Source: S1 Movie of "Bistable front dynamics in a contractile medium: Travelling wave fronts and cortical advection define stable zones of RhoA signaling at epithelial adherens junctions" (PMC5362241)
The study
The authors combine a mathematical model with live imaging to ask what determines where RhoA signalling is found at cell-cell junctions of epithelial cells, in particular at the zonula adherens, the apical adherens junction. The model considers RhoA and non-muscle myosin IIA, diffusion, and flow in the contractile cell cortex. In other movies contractility is changed with a drug.

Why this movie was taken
It is the untreated control. Confluent MCF-7 human mammary epithelial cells are transfected with GFP-AHPH, a reporter made from the C-terminus of anillin that binds GTP-loaded (active) RhoA, so its location indicates where active RhoA is. Transfection is transient, so neighbouring cells may be present but dark. Single greyscale panel; spinning disk confocal, maximum projection of 30-40 slices through the whole cell, viewed from above. One frame per minute, printed clock 0 to 119 min. No scale bar; the methods give 0.211 µm per pixel, but whether this file keeps that scale is not stated.

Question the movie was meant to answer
Where is the active RhoA signal in untreated cells, and how do its width, borders and brightness behave over two hours?

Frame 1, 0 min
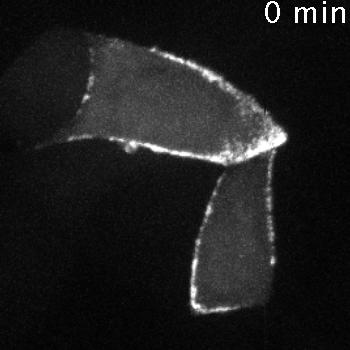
These are MCF-7 epithelial cells in a confluent sheet, where each cell pulls on its neighbours through the actomyosin cortex attached to cadherin junctions. RhoA-GTP drives this tension by activating ROCK, hence myosin II, and formins, which build actin. In earlier work on these junctions, myosin IIA also protected RhoA from inactivation by helping to keep a RhoGAP away. Contractile cortical flow could gather these proteins while diffusion spreads them, so the experiment asks whether that balance keeps active RhoA in a confined zone. This control shows the zone with contractility undisturbed.

Two cells express clear GFP-AHPH, a third beside the larger one is faint, and unlabelled neighbours probably fill the dark areas. Active RhoA is already concentrated at cell borders, while the dim, even interior is probably mostly unbound cytosolic reporter. Along much of the larger cell's long sides the zone is a narrow band with a sharp inner edge; in the smaller cell it is thinner and beaded, and fades at one corner. The shared border is brightest, perhaps because both cells contribute reporter. Near the larger cell's pointed end the zone broadens into a speckled mesh, which could be active RhoA on the adjoining cortex or a sloping junction flattened by projection.

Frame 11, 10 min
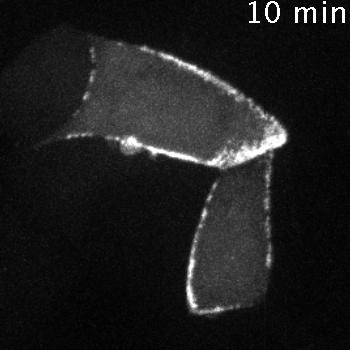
The cells hold active RhoA at their borders while those borders slowly move. The smaller cell's two long sides both drift the same way, toward its more curved side, yet the zone stays narrow and travels with them. RhoA and its reporter probably exchange faster than this, so the zone is likely being renewed continually rather than sitting as a fixed deposit. Where the curved side meets the shared border, the GFP-AHPH line shortens, and by 10 min a dim stretch separates it from the vertex.

The mesh at the larger cell's pointed end is less stable. Along the outer flank it draws in to a thinner, beaded band, while beside the shared border it stays broad although its inner fringe draws in by about a fifth. Cortical flow could have gathered active RhoA toward the junction, but a change in the junction's slope would look similar.

On the larger cell's long side, the small round bulge enlarges gradually and a tiny second bud appears beside it by 10 min. These may be blebs, where pressure from contraction pushes membrane out at a weak spot, although blebs in other cells usually retract within a few minutes.

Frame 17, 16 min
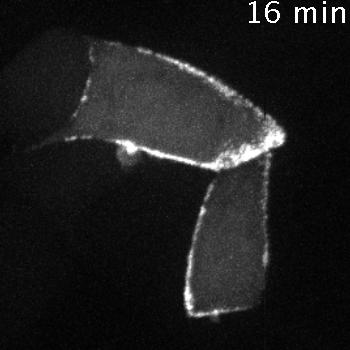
The larger cell keeps active RhoA in a narrow band along its long sides while the membrane beside that band bulges and recovers. From about 12 min a dim lobe swells outward from the established bulge, and GFP-AHPH concentrates at its base, in line with the junction. The lobe is about as dim as the cell interior, so it is probably a cytosol-filled bleb with little active RhoA on its surface, while the RhoA-rich cortex stays behind at the neck. The tiny second bud fades by 13 min, shows faintly again at 14–15 min and is gone by 16 min, fitting short-lived blebs that retract at a weak spot. Another small, faint one has appeared on the smaller cell's far end.

Beside the shared border the mesh is patchier but keeps the same width, so active RhoA is being rearranged within the zone rather than gathered into a thinner one. The smaller cell's long sides keep drifting together, their zones still thin.

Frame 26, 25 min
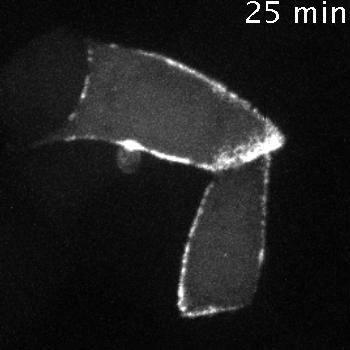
The smaller cell is being displaced at one end while active RhoA stays on its junctions. Its far end moves further toward the curved side, but the end attached to the larger cell shifts only about half as far, so the cell tilts about the shared border. Unequal pull from unlabelled neighbours is a likely cause. GFP-AHPH remains a thin, beaded line on both moving sides, including one persistent brighter patch, so the zone follows the junction even as the cell changes shape.

The far-end bud fades away by about 20 min, consistent with a retracting bleb. The larger cell's dim lobe instead persists and rounds up, while the RhoA-rich base flattens into line with the junction. Lasting over ten minutes, it is not behaving like a typical quick bleb; its neck may be constricted.

The mesh at the shared border becomes slightly more diffuse. The outer flank, by contrast, thins again, so width is regulated locally or altered by junction slope.

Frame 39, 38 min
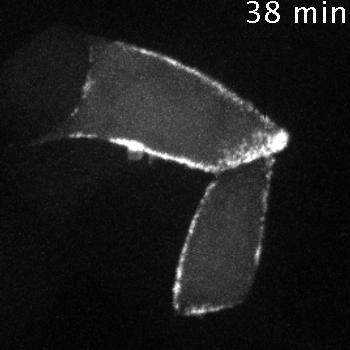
The larger cell draws its persistent bleb back in while active RhoA is lost from part of the junction beside it. The dim lobe shortens mainly between about 27 and 34 min and is a small stub by 38 min. That weakens my idea of a constricted neck: its contents can probably still flow back, and RhoA-driven contraction at the base may help. A tiny bud beside it suggests this stretch of membrane remains prone to blebbing.

At the shared border, GFP-AHPH becomes much more uneven. Between about 26 and 32 min the signal along most of it roughly halves and its mesh narrows by about a quarter and turns granular, while the pointed end keeps a compact, intense patch. Cortical flow may be drawing active RhoA to this corner, but local inactivation along the rest of the border or a change of slope would look similar. Along the outer flank the band has lost its inner fringe and is narrow.

The smaller cell continues to tilt slowly. Its thin zones and persistent bright patch move with the junctions, but the bright zone at the far end of its curved side starts to dim after about 30 min and breaks away from the band along its end. RhoA activity there is probably falling, since both adjoining bands remain.

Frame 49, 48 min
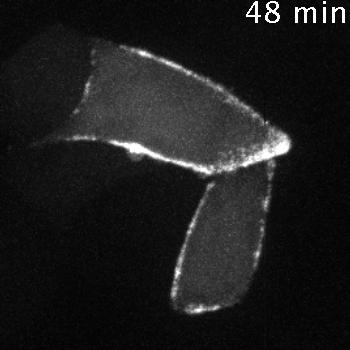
The larger cell redistributes active RhoA along its shared border rather than simply accumulating it at the corner. GFP-AHPH in the compact corner patch extends into a more continuous, intense band along the junction beside it by 48 min, while the mesh behind it thins further, becoming finer and dimmer on its inward side. Cortical flow toward the junction could produce this graded zone, but a change in junction slope remains possible. Along the outer flank a faint inner fringe returns, so the narrowing seen at 38 min was not permanent.

The smaller cell's tilting has nearly stalled, and its zone is now interrupted at both ends of its curved side. The line still stops short of the shared border, as it has since about 10 min, with a blunter end from about 43 min. At the far corner GFP-AHPH falls to about half its level at 25 min, leaving a dim gap between the side and the end. RhoA activity is probably low at these two vertices, or the contacts may be remodelling; the reporter alone cannot show separation. A brighter stretch forms on the straighter side near the shared border.

The larger cell's bleb lingers as a stub, so retraction is incomplete, whereas its tiny neighbour disappears by 40 min. Another faint bud at the smaller cell's far end comes and goes within minutes, as blebs usually do.

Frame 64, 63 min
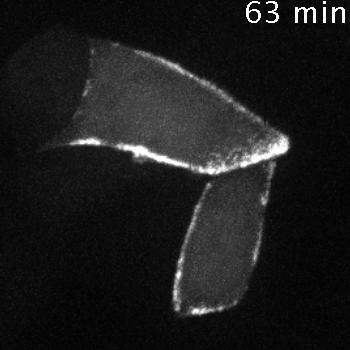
The larger cell keeps active RhoA in a narrow zone as its border changes shape. Its outer flank moves inward and straightens, with GFP-AHPH travelling along it as a fairly sharp band and the brightest bead near its far end becoming less prominent. On the opposite side, the reporter brightens in the segment nearest the faint neighbour, though a weak gap still separates it from the main band. RhoA activation or cortical gathering is probably being adjusted locally, since this is not a uniform rise.

At the shared border, the bright band becomes patchy around 56 min, then by 63 min is continuous along almost the whole contact. The mesh persists behind it, so active RhoA is not simply being swept into a thin line.

The smaller cell barely moves, and its dim vertex gap persists, favouring a lasting local difference over a brief fluctuation. At its far end, by contrast, GFP-AHPH on the curved side partly recovers toward the corner, so the loss there was reversible. The brighter stretch on its straighter side tightens into a small focus, perhaps a membrane fold.

The larger cell's bleb stub becomes smaller and irregular, while a small bud beside it comes and goes.

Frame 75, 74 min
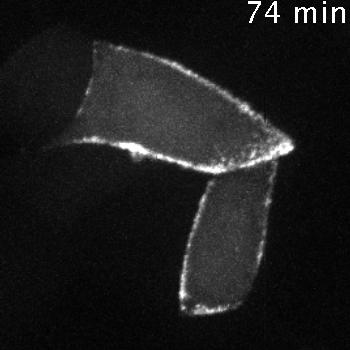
The larger cell shifts active RhoA along its borders without losing the zone. GFP-AHPH dims in the segment nearest the faint neighbour while the gap beside it fills, leaving a more continuous band. Lateral cortical flow or altered local activation could both do this. The blunt corner becomes sharper, perhaps because neighbours pull on this vertex. The mesh thins and dims along the shared border yet spreads along the adjoining outer flank, where a bead appears by about 70 min. Gathering into the junction would not explain that spread, although junction slope still could.

The smaller cell's far end moves back away from its curved side from about 65 min, slightly reversing the earlier tilt; the balance of pull has probably changed. Its thin zones follow, and the long-lasting bright patch on the straighter side, though dimmer than at 48 min, stays about twice as bright as the rest of that side. Signal near the far corner broadens and turns granular. The focus on the straighter side shrinks, and the vertex gap remains.

The larger cell's bleb stub rounds up again rather than disappearing, so retraction remains incomplete.

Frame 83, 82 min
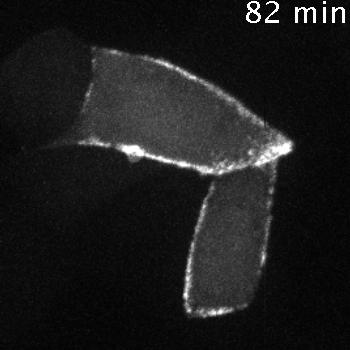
The larger cell gathers active RhoA toward its pointed corner, undoing part of the earlier spread. By 82 min the mesh there has condensed into a broad, intense patch, mostly in the last two or three minutes, while the rest of the shared border is thinner and patchier. Cortical flow toward the corner would fit, but local activation or folding at the vertex is possible. The outer flank shifts inward at its far end and loses its bead, and the segment nearest the faint neighbour dims.

The smaller cell's far end keeps moving away from its curved side, so the reversal is sustained. Its side zones stay thin, but the signal at its far corner remains granular. The long-lasting patch on the straighter side brightens again, so active RhoA keeps returning to the same stretch of junction. The vertex gap remains dim.

The bleb stub rounds up further, with more GFP-AHPH at its base and a faint rim, perhaps from cortex reassembling. A small bud between it and the shared border lasts only minutes.

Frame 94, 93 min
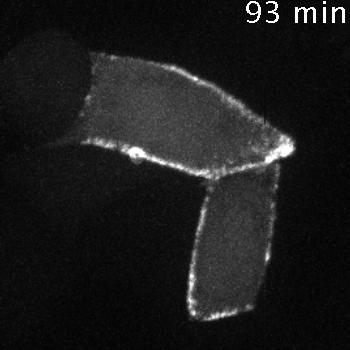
The larger cell tightens active RhoA into narrower zones near its pointed end. GFP-AHPH at the corner condenses into a smaller, rounder patch. By about 88 min the patchy shared border is becoming a thin, more continuous band, and by 92 min its zone is about half as wide as at 82 min, the narrowest so far, as the mesh behind it fades. Cortical flow toward the junction would fit, though a steeper junction could give the same narrowing. The adjoining outer flank keeps a granular fringe, so any tightening is local.

The smaller cell's far end continues away from its curved side while the opposite end of that side shifts slightly the other way, so the side straightens. Increased junctional tension could do this, as could neighbours pulling. Dim reporter now partly bridges the vertex gap, so the low activity there was long-lasting but not fixed.

The larger cell's bleb stub shrinks. At about 92–93 min GFP-AHPH rings a small dark spot within the bright base, but the outer lobe beyond it stays dim. RhoA-rich cortex is therefore concentrated at the neck, perhaps creeping outward from it, and not yet covering the bleb.

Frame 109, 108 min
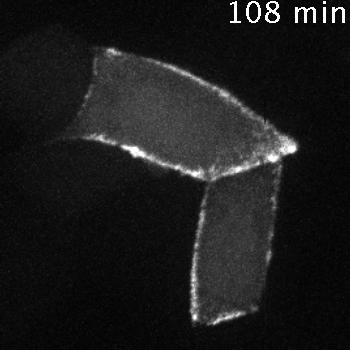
The larger cell finally draws its long-lived bleb almost completely back into the junction, while a fresh one swells next to it. The stub's dark centre fills, bright GFP-AHPH spots reach the lobe itself at about 103–105 min, and by 108 min only a bright, slightly thickened stretch of border remains. This fits RhoA-rich cortex reassembling late and helping retraction, though myosin is not imaged. From about 105 min a dim lobe balloons from the membrane between this site and the shared border and is broad by 107–108 min. Its dim contents suggest cytosol pushed out ahead of RhoA-rich cortex.

Active RhoA spreads again near the pointed end: the compact patch loosens into granular mesh from about 103 min, then resolves into two foci at 108 min. The tightening seen at 93 min was therefore temporary; local activation, diffusion outpacing flow, or a changed junction slope could explain this. The outer flank smooths into an even arc, while GFP-AHPH gathers near its end by the faint neighbour.

The smaller cell's curved side now joins the shared border by a thin, dim, nearly continuous line, and that vertex sharpens, suggesting a changed balance of pull. Its far end keeps moving away from the curved side, with zones still narrow along its sides.

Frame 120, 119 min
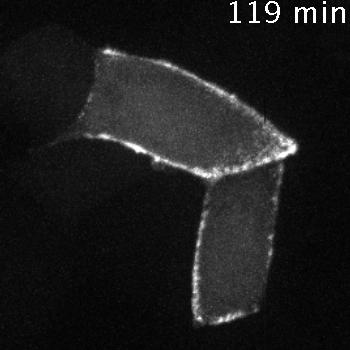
The larger cell smooths active RhoA back into narrow bands along its long sides while its membrane keeps blebbing. The thickened remnant of the old bleb merges into the junction. The dim lobe that swelled beside it shrinks to a small bud by about 113 min, and that bud gains a GFP-AHPH bead at its base by about 117 min, a short repeat of the earlier bleb's RhoA-rich neck. Another at the flank's far corner comes and goes within minutes.

At the pointed end, the two foci give way to a compact tip. The mesh there stays broad until about 117 min, then thins, leaving two bands that converge on the corner. Cortical flow or a steeper junction could explain this. The vertex at the smaller cell's curved side loosens into a dim, wider web, so its sharpening was temporary. The smaller cell's side zones stay thin as it shifts slightly further.

The side facing the faint neighbour keeps its dim, beaded line, and the larger cell's thin tail beside that neighbour does not lengthen.

Over two hours, active RhoA stays junctional and mostly narrow despite local fluctuations. This fits continual renewal, but does not by itself show that flow confines it.

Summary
In an epithelial sheet, active RhoA at junctions drives actomyosin contraction through ROCK and formins, so cells stay under tension and pull on one another. In these MCF-7 cells, GFP-AHPH stays concentrated at the borders for all 119 min, and the zone travels with the junctions. The smaller cell tilts toward its curved side, mostly by about 36 min, stalls, then reverses from about 65 min, probably as the balance of pull changes. At about 0.1 µm/min, if the published scale holds, this is similar to junction drift measured in other MCF-7 sheets (PMC3142163). Its side zones stay thin, but its far corner loses about half its signal between 25 and 45 min, partly recovers by 70 min and becomes granular.

The larger cell keeps narrow bands along its long sides, but its pointed end fluctuates. Signal in the broad mesh behind the shared border roughly halves between 26 and 32 min, and the zone is narrowest at about 92 min. It widens slightly by 103–108 min and remains thinner than at the start. A bleb swells from about 12 min, shortens mainly at 27–34 min, and its stub is reabsorbed by about 108 min, as another lobe swells beside it and shrinks. Smaller blebs come and go within minutes.

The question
The movie answers this partly. It clearly shows active RhoA at cell borders, above a dim interior, in every frame. Along the larger cell's lower long side the zone keeps a width of about 1.3 µm, at the published scale, with a fairly sharp inner edge. At the shared border it is broader and grades inward, narrowing from about 5 to about 2 µm. Brightness varies locally, and the pointed end is usually strongest. Reporter on the larger cell's long sides falls by roughly a third or more, whereas the interior falls only about 5%, so uniform bleaching alone does not explain it; the brightest early signal is clipped, so the fall may be larger. The maximum projection cannot place the signal at the zonula adherens, and a sloping junction could mimic a wide zone. Flow, diffusion and myosin are not shown, so the cause of confinement is not tested here. In the companion movie with the ROCK inhibitor, a narrow junction broadens to nearly twice its width within about 10 min of the drug, forming a similar granular mesh. ROCK-dependent contractility is therefore a plausible, untested influence on the mesh in this control.

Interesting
1. The long-lived bleb keeps GFP-AHPH at its base, shows a ring within that base at about 92–93 min and bright spots on the lobe at 103–105 min, just before final retraction. RhoA-dependent cortex may have reassembled slowly; in other cells blebs retract within 1–2 min (PMC4632591). The sequence is fairly clear, the cause only suggested. Test: image F-actin and myosin IIA with a membrane marker, and inhibit ROCK during retraction.

2. Vertices differ. The larger cell's pointed tip is bright, whereas the smaller cell's vertex on its curved side is dim from about 10 min and only partly bridged by 93 min. The smaller cell's far corner loses and partly regains signal in between. Tension or RhoA regulation may differ between vertices, but uneven expression or geometry could contribute; confidence is moderate. Test: co-image E-cadherin and a tricellular marker, then laser-cut adjoining junctions.

3. One cell holds narrow bands and a changing mesh at once, suggesting local control of zone width. Confidence is low because junction slope could explain it. Test: inspect unprojected stacks with a membrane marker and track cortical myosin.

